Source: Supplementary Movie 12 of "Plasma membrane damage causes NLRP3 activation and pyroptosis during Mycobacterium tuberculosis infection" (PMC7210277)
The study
The authors infect human macrophages with Mtb and use live imaging of single cells to follow damage to host membranes, inflammasome activation and cell death.

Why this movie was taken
It is one of two movies with the same description (11 and 12), made to look at the acidity of Mtb-containing compartments and their integrity. The cells are THP-1 macrophages (PMA-differentiated human monocytic line) expressing Gal3-mScarlet (magenta); galectin-3 binds glycosylated proteins normally confined to the inner phagosomal membrane and is used as a marker of ruptured phagosomes. LysoView633 (green) is a pH-sensitive dye marking acidified compartments. Blue is Mtb-BFP; blue and green overlap looks cyan. No inhibitor is mentioned. Single-panel confocal time-lapse; the printed clock (h:min) runs from 00:00 to 04:20. Whether 00:00 is the moment of infection is not stated. Scale bar probably 10 µm, as in the related figure.

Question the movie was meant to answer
Do the LysoView and galectin-3 signals at individual bacteria change over time, and how do they relate to each other?

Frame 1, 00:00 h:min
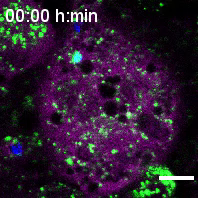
The large macrophage in the centre is holding a small clump of Mtb in a compartment that is still acidic and shows no sign of rupture. LysoView overlaps the BFP-labelled bacteria strongly, and galectin-3 is spread through the cytosol without concentrating around them.

Normally, a macrophage phagosome fuses with endosomes and lysosomes while V-ATPase pumps in protons. LysoView needs both that pumping and a membrane tight enough to hold the gradient, and the many small LysoView puncta here are the cell's endolysosomes. Galectin-3 is cytosolic, whereas the glycans it binds face the phagosome lumen, so it can gather there only if the membrane opens. From other work, Mtb resists acidification and damages the membrane using its ESX-1 secretion system and the lipid PDIM. The experiment asks whether acidity is lost as galectin-3 arrives.

Not all bacteria start alike. The Mtb in the dim neighbouring cell, and a smaller group near the upper edge of the central cell, have little LysoView. Without a galectin-3 coat, this could mean arrested maturation, earlier leakage or, for the edge group, bacteria not yet internalised. The round voids that exclude both markers are probably lipid droplets or non-acidic vacuoles.

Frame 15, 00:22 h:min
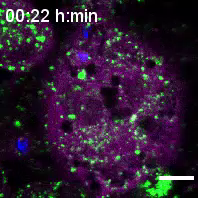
The Mtb compartment in the central macrophage has lost its acidity, and the loss took no more than two minutes. LysoView still filled the bacteria at 6 min and had fallen to roughly a fifth by 8 min. It climbed back to about half from 10 to 14 min, then was gone again by 16 min. Lysosomes elsewhere in the cell keep their signal, so the cause is local rather than dye bleaching or a cell-wide V-ATPase failure. The bacteria's BFP dims only slightly across the drop, so leaving the focal plane cannot explain it.

A proton leak through a damaged membrane is the likeliest explanation, and the partial return could mean brief resealing and renewed pumping. In other work, ESCRT machinery repairs small lesions that let protons through (PMC6282207). The bacteria now look violet with a faint galectin-3 haze beside them, no brighter than patches of cytosol elsewhere. There is no coat, so LysoView loss comes before any galectin-3 accumulation.

About 5 µm from the bacteria, a large LysoView-positive vesicle without Mtb brightened between 12 and 18 min, as the bacteria lost their partial signal. It is probably a lysosome; no transfer or fusion between the two is visible. The other two bacterial groups remain LysoView-low.

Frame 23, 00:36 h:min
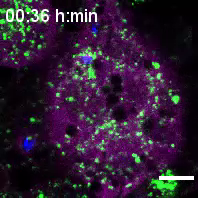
The macrophage is gathering acidic vesicles around the Mtb compartment that lost its acidity, but the compartment itself has not clearly reacidified. From about 28 to 30 min, LysoView puncta collect beside the bacteria, and by 36 min they form a dense, partial collar that includes the large vesicle seen earlier. The bacteria inside still look violet-blue, without the strong LysoView overlap they had at the start.

These are probably lysosomes carried in along microtubules, docking to fuse or supplying membrane to a damaged phagosome. In other work, lysosomes also gather near damaged membranes. Puncta elsewhere in the cell look somewhat stronger too, so a small focus shift may exaggerate the clustering, and fusion is not resolved.

Galectin-3 stays a faint haze with no distinct coat, so a small, proton-permeable lesion still fits better than wide rupture. The upper-edge bacteria now appear surrounded by galectin-3-containing cytoplasm, making internalisation more likely; like those in the dim neighbour, they remain LysoView-low.

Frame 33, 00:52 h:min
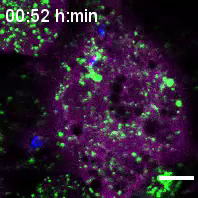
The damaged Mtb compartment in the central macrophage now recruits galectin-3, the first evidence that its membrane has opened enough for a protein to reach lumenal glycans. A distinct galectin-3 focus appears on the bacteria at 38 min, absent two minutes earlier, and brightens at 40-42 min. It is weaker at 44 min, then sits at both ends of the clump at 46-48 min and brightly at one end at 52 min. Galectin-3 forms patches rather than a full coat, suggesting local lesions or one torn piece of membrane. It follows the first loss of acidity by about 30 minutes, fitting a small proton leak that later widens.

At 50 min LysoView briefly covers the bacteria again, with galectin-3 still beside them, and is largely gone two minutes later. If real, the membrane probably resealed, or a lysosome fused, before leaking again; an acidic vesicle passing over the clump could look the same. Lysosomes stay clustered around it, more densely from 38 min. The other two bacterial groups remain LysoView-low without galectin-3 foci.

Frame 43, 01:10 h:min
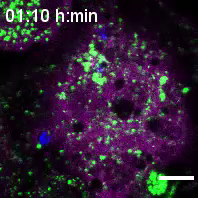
The macrophage keeps the damaged Mtb compartment open to galectin-3 and tightly ringed by lysosomes, until the bacteria begin to move off the marked membrane. Galectin-3 stays within about 2 µm of the bacteria from 52 to 68 min, brightest at 66-68 min. This persistence makes real binding to exposed lumenal glycans more convincing than chance overlap. It remains a local patch rather than a coat, suggesting limited rupture or one damaged membrane domain.

The LysoView-positive vesicles around the clump now look larger and more closely packed, and LysoView covers part of the clump at 60-68 min without filling it. The vesicles may be fusing with one another, or the cell may be delivering membrane for repair or for lysophagy, but neither is resolved. At 70 min the bacteria have shifted by nearly 2 µm, while the galectin-3 focus, dimmer but still present, stays among the lysosomes about 2.5 µm away. The membrane therefore still looks damaged, not repaired.

Mtb in the dim neighbour touches a LysoView punctum in several frames without gaining overlap, and the upper-edge group also stays LysoView-low. The central cell's large marker-free void may be a swelling or merging vacuole, or simply one coming into focus.

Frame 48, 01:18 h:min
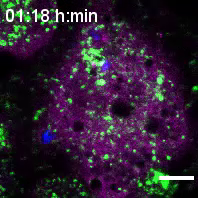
The central Mtb have pulled away from the galectin-3-marked membrane and from the lysosomes packed around it. Between 68 and 72 min the bacteria move nearly 3 µm within the cell, while the lysosome cluster stays in place. The galectin-3 focus is faint at 72-74 min, then clear again at 76 and 78 min among the lysosomes, about 3.6 µm from the BFP signal. Little galectin-3 now lies on the bacteria themselves, and their BFP is bright, so they are in focus.

A torn phagosome remnant left behind as the bacteria slip out would look like this, and the bacteria would then be in the cytosol or inside another membrane. A neighbouring damaged lysosome is an alternative, and a connection outside this optical plane is also possible; no membrane label settles it.

Lysosomes now lie mainly on one side of the bacteria. LysoView overlaps one edge of the clump around 74 min and at 78 min, while the rest stays BFP-only. A docked acidic vesicle explains this better than reacidification of the whole compartment.

The LysoView-low upper-edge Mtb now has a diffuse galectin-3 patch beside it, faint from about 66-72 min and most evident from 74 min. This may be early membrane damage there too, but it does not clearly overlap the bacteria. Mtb in the dim neighbour remains LysoView-low and uncoated.

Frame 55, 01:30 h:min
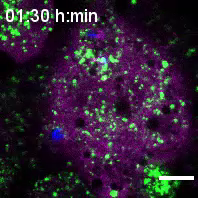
The macrophage now has galectin-3 touching a second Mtb site. The patch beside the upper-edge bacteria keeps much the same brightness as at 76 min, but by 88-90 min it abuts one end of the now elongated BFP signal. Its persistence across frames favours local membrane damage over chance overlap. These bacteria have stayed LysoView-low throughout, so no loss of acidity preceded the patch here; either their compartment never acidified or it leaked before recording began.

At the central clump, galectin-3 is at background on the bacteria at 80-84 min and a weak patch appears on them at 86-88 min. A separate focus is still about 3 µm away at 90 min. LysoView stays at the edge until about 86 min, enters part of the clump at 88 min and covers most of it at 90 min. Resealing or lysosome fusion could restore acidity this way, but the clustered lysosomes have rearranged and the large void has faded, so a focus shift placing lysosomes over the bacteria is equally plausible.

The third Mtb group has moved about 3 µm and now lies at the central macrophage's margin, making its earlier assignment to the dim neighbour uncertain. It remains LysoView-low and uncoated.

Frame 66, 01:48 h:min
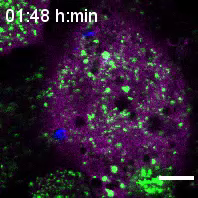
The central Mtb compartment still fails to hold acidity: the LysoView overlap seen at 90 min has shrunk to one edge by 92 min and is mostly gone at 96-100 min, when the bacteria look violet inside a partial collar of lysosomes. Overlap returns in part at 104 min. Such short swings could be repeated resealing and leaking, but acidic vesicles passing or docking against a leaky phagosome explain them more simply. Galectin-3 remains only a weak haze here, so there is no sign that the rupture is widening.

By 108 min the lysosome cluster has thinned into fewer, rounder vesicles, one of them abutting the clump. Lysosomes may have fused or dispersed, but the bacteria's BFP is also faint, so the clump is probably leaving the focal plane.

At the upper-edge Mtb, galectin-3 is still present at 92 min, fades by 96 min and does not return, so my earlier case for membrane damage there is weaker; the patch may have detached or moved out of plane. These bacteria and the third group remain LysoView-low and uncoated.

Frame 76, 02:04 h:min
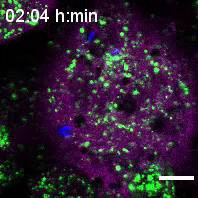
The central Mtb remain in a compartment that does not hold acidity, while the macrophage keeps lysosomes pressed against it. The bacteria's BFP is faint at 108 min, partly overlaps a large LysoView-positive vesicle at 110 and 116 min, but sits beside it at 112 and 120 min. By 124 min the clump is clearer, violet and LysoView-low, flanked on one side by a dense row of acidic vesicles. Its return supports a focal-plane change at 108 min, and the alternating overlap fits lysosomes docking or passing better than lasting reacidification. Fusion is still not resolved.

No distinct galectin-3 focus reappears. The damaged patch may have been resealed, removed or left the plane, but the rupture is not visibly spreading.

The upper-edge Mtb turns within the cell, yet stays LysoView-low and uncoated. The third group now lies within the central macrophage's galectin-3-containing cytoplasm, so it probably belongs to this cell. It too remains uncoated, so low acidity alone does not indicate rupture.

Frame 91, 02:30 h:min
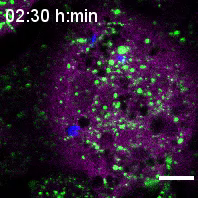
The macrophage keeps delivering lysosomes to the central Mtb, but their compartment still does not become lastingly acidic. The bacteria look violet at 130 min, gain partial LysoView overlap at 132 min and lose most of it by 136-140 min, while acidic vesicles pack tightly along one side. By 146 min a LysoView-positive vesicle roughly 3 µm across lies on the opposite side, and it is still there at 150 min, when the packed lysosomes have resolved into separate round vesicles. Lysosomes fusing with one another could build such a vesicle, but no merger is visible and it may have moved into plane. It holds acid beside bacteria that do not, so the defect remains local to the Mtb compartment.

Lysosomes also touch one end of the upper-edge Mtb from about 130 to 146 min, without filling its compartment with LysoView, suggesting docking without productive fusion. The third group remains LysoView-low. None of the three groups shows a distinct galectin-3 focus, so there is no sign of new wide rupture.

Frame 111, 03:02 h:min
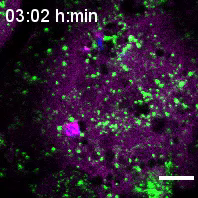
The macrophage has suffered its clearest phagosome rupture yet, around the third Mtb group. These bacteria had no coat at 154 min, but at 156 min galectin-3 covers most of the clump, and the coat then keeps about the same area and brightness through 182 min. Such dense binding, complete within a single two-minute step, implies that much of the membrane's lumenal glycan became accessible almost at once, unlike the limited patch at the central Mtb. This compartment was LysoView-low from the start, so acidity was already missing long before rupture. Arrested acidification or a small earlier leak could explain that; in other work, restricted acidification favours phagosome rupture by Mtb (PMC4450080). Several lysosomes abut it by 182 min, but it has not reacidified.

Near the upper-edge Mtb, a separate galectin-3 focus emerges among acidic vesicles at 174-176 min and sharpens by 182 min about 4 µm away. A fainter patch also touches one end of the bacteria at 182 min. Following the bacteria through their turn, this is the same end that carried galectin-3 around 90 min, so the damaged membrane had probably stayed there out of plane. The separate focus may be a membrane fragment or a damaged lysosome. The central Mtb keeps its adjacent lysosomes without a new galectin-3 focus, and fades by 182 min, probably out of plane. The macrophage still retains cytosolic galectin-3 and acidic lysosomes, so the damage remains local.

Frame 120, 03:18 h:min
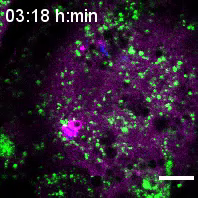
The macrophage's ruptured third Mtb compartment stays open, and galectin-3-positive membrane now extends beyond the bacteria. The dense coat persists throughout, and from 192-194 min galectin-3 also rims a small void that had lain beside the clump unmarked at 190 min. The galectin-3-positive area grows from about 10 to 17 µm² around this time. Since galectin-3 needs exposed glycans, the void may be a damaged vacuole connected to the phagosome; a lipid droplet wrapped by torn phagosomal membrane would look similar.

Lysosomes gather along one side of this compartment, most densely around 190-192 min, just before and as the rim appears, but LysoView does not fill it. Their contact could serve repair or lysophagy, yet neither has visibly restored acidity.

At the upper-edge Mtb, galectin-3 persists at one end, strengthening the case for local damage, while the separate focus remains bright and lies about 6 µm away by 198 min. The faint central Mtb gains partial LysoView overlap until about 192 min, then appears mostly violet again, consistent with passing lysosomes. Acidic vesicles persist across the cell, so degradative capacity is not globally lost.

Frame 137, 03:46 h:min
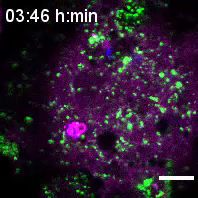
The macrophage has neither resealed nor reacidified the ruptured compartment around the third Mtb group. More than an hour after the coat first appeared at 156 min, galectin-3 still encloses the bacteria and rims the small void beside them, and the two now form a compact, two-lobed body. Fewer lysosomes touch it by 220-226 min, so their earlier contact brought no visible recovery of acidity. A nearby void about 5 µm wide has no galectin-3 rim, which means large vacuole-like structures are not all damaged.

At the upper-edge Mtb, galectin-3 is lost from view from about 208 to 220 min and returns at the same end at 222 min, probably because that end left the focal plane. The separate galectin-3 focus touches acidic vesicles repeatedly, overlapping a cluster at 214 min, sitting apart at 220 min and partly overlapping again at 224-226 min. This could be lysophagy of damaged membrane, although simple docking looks similar.

Central Mtb stays mostly LysoView-low, with one galectin-3 spot at its edge in a single frame at 216 min. A neighbouring cell shows a small galectin-3 focus without visible Mtb, possibly a damaged lysosome.

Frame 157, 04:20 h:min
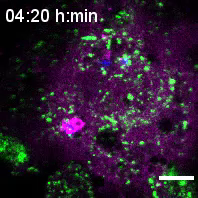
The macrophage has drawn a ring of lysosomes around the central Mtb, which regain partial LysoView overlap and a galectin-3 spot together. A large acidic vesicle lies over the clump at 234 min and abuts it from 236 min. LysoView then overlaps part of the clump in most frames, and several vesicles encircle it by 248-260 min. This overlap lasts longer than most earlier episodes, so resealing or fusion is possible, but tightly docked lysosomes could look the same. A small galectin-3 spot sits at the edge of the bacteria in nearly every frame from 236 to 252 min, brightest at 248 min, and again at 260 min. Because it persists beside the returning LysoView, damaged membrane is still there, or has come back into plane, which argues against a cleanly repaired compartment.

The upper-edge Mtb keeps its galectin-3 patch at one end and stays LysoView-low. The separate galectin-3 focus pulls clear of the acidic cluster by 230 min and persists, which weakens my lysophagy reading. The third group remains densely coated more than 100 minutes after rupture, with acidic vesicles at its edge but no filling.

Across the movie, acidity was lost before galectin-3 arrived at the central site, while the other two sites were already LysoView-low. The macrophage still holds cytosolic galectin-3 and acidic lysosomes, so this local damage has not visibly lysed it.

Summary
A macrophage holds Mtb in compartments that stay acidic only if proton pumping continues and the membrane is tight. Galectin-3 binds once an opening exposes lumenal glycans. The central Mtb were strongly LysoView-positive at 0-6 min and lost most of that signal by 8 min, while lysosomes elsewhere stayed acidic, so the failure was local. About half returned at 10-14 min and was gone by 16 min. Lysosomes clustered around the bacteria from 28-36 min, and patchy galectin-3 appeared at 38 min. Between 68 and 72 min the bacteria moved nearly 3 µm, leaving a galectin-3 focus among the lysosomes. LysoView overlap then came and went until a longer partial return at 236-260 min, with a small galectin-3 spot at the edge in most frames.

The upper-edge Mtb stayed LysoView-low, with a patch beside one end at about 74-92 min and again at the same end, after the bacteria had turned, from 182 min with gaps. The third group, also LysoView-low, was uncoated at 154 min, densely coated at 156 min and still coated at 260 min. The macrophage kept acidic lysosomes and cytosolic galectin-3, so it had not visibly lysed.

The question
Partly. Both signals change at individual sites. At the central Mtb, LysoView falls between 6 and 8 min and a galectin-3 focus follows at 38 min, consistent with a small proton leak before a larger opening. In the companion movie (Movie 11) an LysoView-positive bacterium instead lost LysoView and gained galectin-3 within the same two-minute step, so the delay is not fixed. The later return of LysoView beside galectin-3 (236-260 min) could be resealing, fusion or merely docked lysosomes; the persistent galectin-3 spot favours incomplete repair. At the third group, low LysoView precedes the coat (154-156 min) by over two hours, so low acidity does not predict imminent rupture, although in other work restricted acidification favours rupture by Mtb (PMC4450080). Whether these bacteria were inside this cell at first is uncertain. Only one site here shows acidity being lost before galectin-3 arrives, and a single optical plane with focus changes limits interpretation.

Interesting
The central bacteria separated from the galectin-3 focus and its lysosomes at 68-78 min, ending about 3.6 µm away. The movement is secure; whether the bacteria left a torn phagosome, or a damaged lysosome was simply left nearby, is not. A phagosome-membrane label in 3D would show whether any membrane still surrounds them.

Galectin-3 came to rim a void beside the third group from 192-194 min, forming a two-lobed body that persists. Damage may have spread to a connected vacuole, or torn membrane may wrap a lipid droplet. I am confident of the rim but not its cause; a lipid-droplet dye, a lumenal tracer and correlative electron microscopy would distinguish these.

Lysosomes repeatedly gathered around the leaky central compartment, including large vesicles. This could be repair, attempted fusion or lysophagy. The clustering is fairly secure, its function is not. Imaging ESCRT and LC3 reporters with preloaded lysosomal dextran in 3D, with and without microtubule disruption, would test this.

A galectin-3 focus separate from the upper-edge Mtb persisted from 174-176 min, lying about 6 µm away by 198 min. It may be a detached phagosome fragment or a damaged lysosome; I have low confidence in either. LAMP1 and phagosome-membrane labels followed in 3D could trace its origin, and an ESX-1 mutant would test whether bacterial damage is required.

